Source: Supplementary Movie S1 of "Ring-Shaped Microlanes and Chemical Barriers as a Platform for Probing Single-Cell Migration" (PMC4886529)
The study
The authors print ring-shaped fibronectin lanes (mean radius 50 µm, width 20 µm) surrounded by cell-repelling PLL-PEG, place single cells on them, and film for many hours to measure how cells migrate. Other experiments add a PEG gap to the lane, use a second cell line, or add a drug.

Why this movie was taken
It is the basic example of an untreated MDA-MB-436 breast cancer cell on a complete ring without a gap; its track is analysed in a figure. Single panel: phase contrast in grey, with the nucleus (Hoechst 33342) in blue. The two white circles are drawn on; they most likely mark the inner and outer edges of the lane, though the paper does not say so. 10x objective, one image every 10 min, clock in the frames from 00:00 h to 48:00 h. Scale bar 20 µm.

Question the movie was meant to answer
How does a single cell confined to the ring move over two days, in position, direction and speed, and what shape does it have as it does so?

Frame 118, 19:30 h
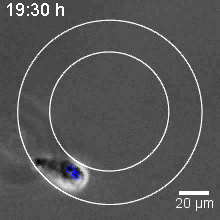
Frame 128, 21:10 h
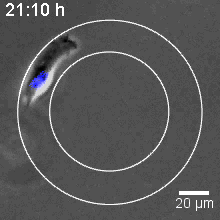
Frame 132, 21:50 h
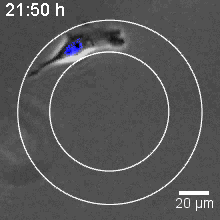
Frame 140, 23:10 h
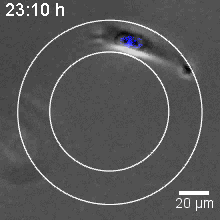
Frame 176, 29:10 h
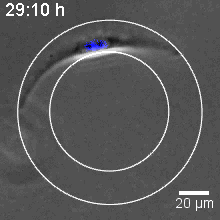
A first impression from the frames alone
Successive tail releases leave the cell longer, like a failing reset. Each stretch-and-release cycle shortens the cell, but the length it returns to tends to rise. Measured lengths after or between releases are about 36 µm (19:00 h), 50 µm (21:10 h), 48 µm (22:00 h) and 70 µm (23:10 h), followed by the 110-130 µm stall. In the second run the shorter states are about 90 µm (42:20 h), 100 µm (44:00 h) and 120 µm (45:40 h), and the cell ends well over 100 µm long. Incomplete detachment, adhesion strengthening or slow cell growth could drive this drift. If the drift is general, growing post-release length might predict an approaching stall. There are few cycles, they are not strictly monotonic, and this is one cell.

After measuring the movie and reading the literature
Cell lengthens between tail releases; stall not explained
One crawling cancer cell tended to get longer over two bursts of movement although its tail kept snapping forward, but the trend was significant in none of five bursts measured in three cells, and most of the lengthening after the first burst came from the old rear crawling backwards.

Tests that the claim needs and that cannot be run here come first: adhesion and volume markers, and many untreated cells on rings without barriers. S1 is the only such movie of this line, so cause stays untested. The test that can be run, whether post-release length rises within a run, came out significant in 0 of 5 runs in three cells.

The cell in S1 moves in two main bursts. In both, the tail holds, stretches and jumps forward, a plain sawtooth in the unwrapped ring. Lengths include the phase halo. The short states are 56, 46, 55, 53, 67, 69 µm in the first burst (p = 0.21) and 122, 109, 114, 127, 126, 138 µm in the second (p = 0.07), followed by a drop to 131 µm. A dark-pixel measure could not confirm the second series. The rise from one burst to the next is plain; the rise within each is a tendency.

The failing-reset reading is not supported. From 19.0 to 27.5 h the cell gained 70 µm. About 26 µm came from the tail lagging the front. The other 44 µm came after 23.3 h, when the old rear advanced backwards by about 67 µm while the old front retreated; Fig. 2 shows this as rest, reversed run, then long rest. Rising short states preceded 2 of 4 unobstructed stalls, one of them in a cell still spreading. The cell later ran with a median of 132 µm, close to its 129 µm in the long rest, so length alone does not impose a stall here. S5, drug-treated, reset from about 142 to 68 µm after a long stall.

Several measurements speak the other way. Both S1 bursts tend upward, and a rest is scored after the second. S1 and S5 are longer when slow, though S2 and S3 are longer when fast. In S3, pooled short states rise from 80 to about 100 µm over the movie, although within passes 2 of 3 fall. S2 and S3 carry barriers, so they are imperfect controls.

Slow lengthening with time fits S1, S3 and the early hours of S2 and S5; growth, flattening and adhesion change cannot be separated.

The source paper already ties one-front shapes to runs and two-front shapes to rest. The nearest opened paper, PMC11062138, describes oscillating backs, spread states, transitions and reversals promoted by rear protrusions in MDA-MB-231 cells. Only the untested length-predicts-stall idea is left as new, and this movie gives little support for it.

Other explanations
1. Failing reset that leads to the stall (first reader): about 10%. For: upward tendency in 2 of 5 runs; rising minima before 2 of 4 stalls; rest scored after run 2. Against: 0 of 5 runs significant; 2 of 4 stalls without it; S5 goes from about 142 to 68 µm after a long elongated stall.
2. Slow growth, spreading or flattening with time: about 50% as a contributor, not exclusive. For: S1 footprint proxy rises from about 715 to 1700 µm²; S3 minima rise over 25 h; S2 and S5 lengthen in their first 12-22 h. Against: no volume marker; the proxy includes halo; S5 returns to 53-66 µm at 40-43 h, so it is not irreversible.
3. Adhesion strengthening at the rear: untestable here.
4. Segmentation artefact: about 10% for the overall rise, which is plain by eye; more serious for individual run 2 minima, where the dark-only measure disagrees.
5. Chance ordering of a few cycles within runs: cannot be excluded (about 30%).

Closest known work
PMC11062138 (2024 review of 1D mesenchymal migration; opened, keyword passages) is nearest. Same: sister line MDA-MB-231 on fibronectin lanes has a moving state with oscillating back (10-60 min), steady and oscillating spread states, and spontaneous transitions; long cells tend to be slow; long-lasting protrusions at the back raise the chance of reversal. Differs: another cell line, and nothing in the passages read on post-release length rising or predicting a stall. Left as new: only that untested prediction.
PMC4886529 (source; opened): same cell, shapes tied to run and rest; no length.
PMC6863396 and PMC7984637 (rear retraction in 3D; abstract openings only, not opened): no length drift mentioned there.
Hennig 2020, Ron 2020 and Amiri 2023: seen only as cited in the review.

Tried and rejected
Dark-only segmentation: loses the lamella in compact frames and breaks at faint fronts. First absolute-contrast segmentation failed before 9 h from a brightness step; fixed by per-frame offset. Fixed-window peak-to-minimum list mixes successive releases; within-run minima were taken by prominence instead; minima quoted for the stalls at 5.5 h (S1) and 10 h (S5) still come from that list.
Length versus speed: rho -0.32 in S1 (median 123 µm below 10 µm/h, 73 µm above 20 µm/h), -0.36 in S5, +0.40 in S2, +0.37 in S3; p values ignore autocorrelation. S1 and S5 go with the first reader's idea, S2 and S3 against, the latter with barriers.
My first version said S3 minima show no drift. That was wrong: pooled over the movie they are 80, 87, 91, 84, 89, 97, 105, 98, 97 µm, rho about 0.83 by hand. Within passes with two or more minima, 1 of 3 goes up and 2 of 3 go down.
HuH7 ends not trackable. Searches 31, 32, 36-38 found no paper on the drift; they missed some papers the review cites, so absence is weak evidence.

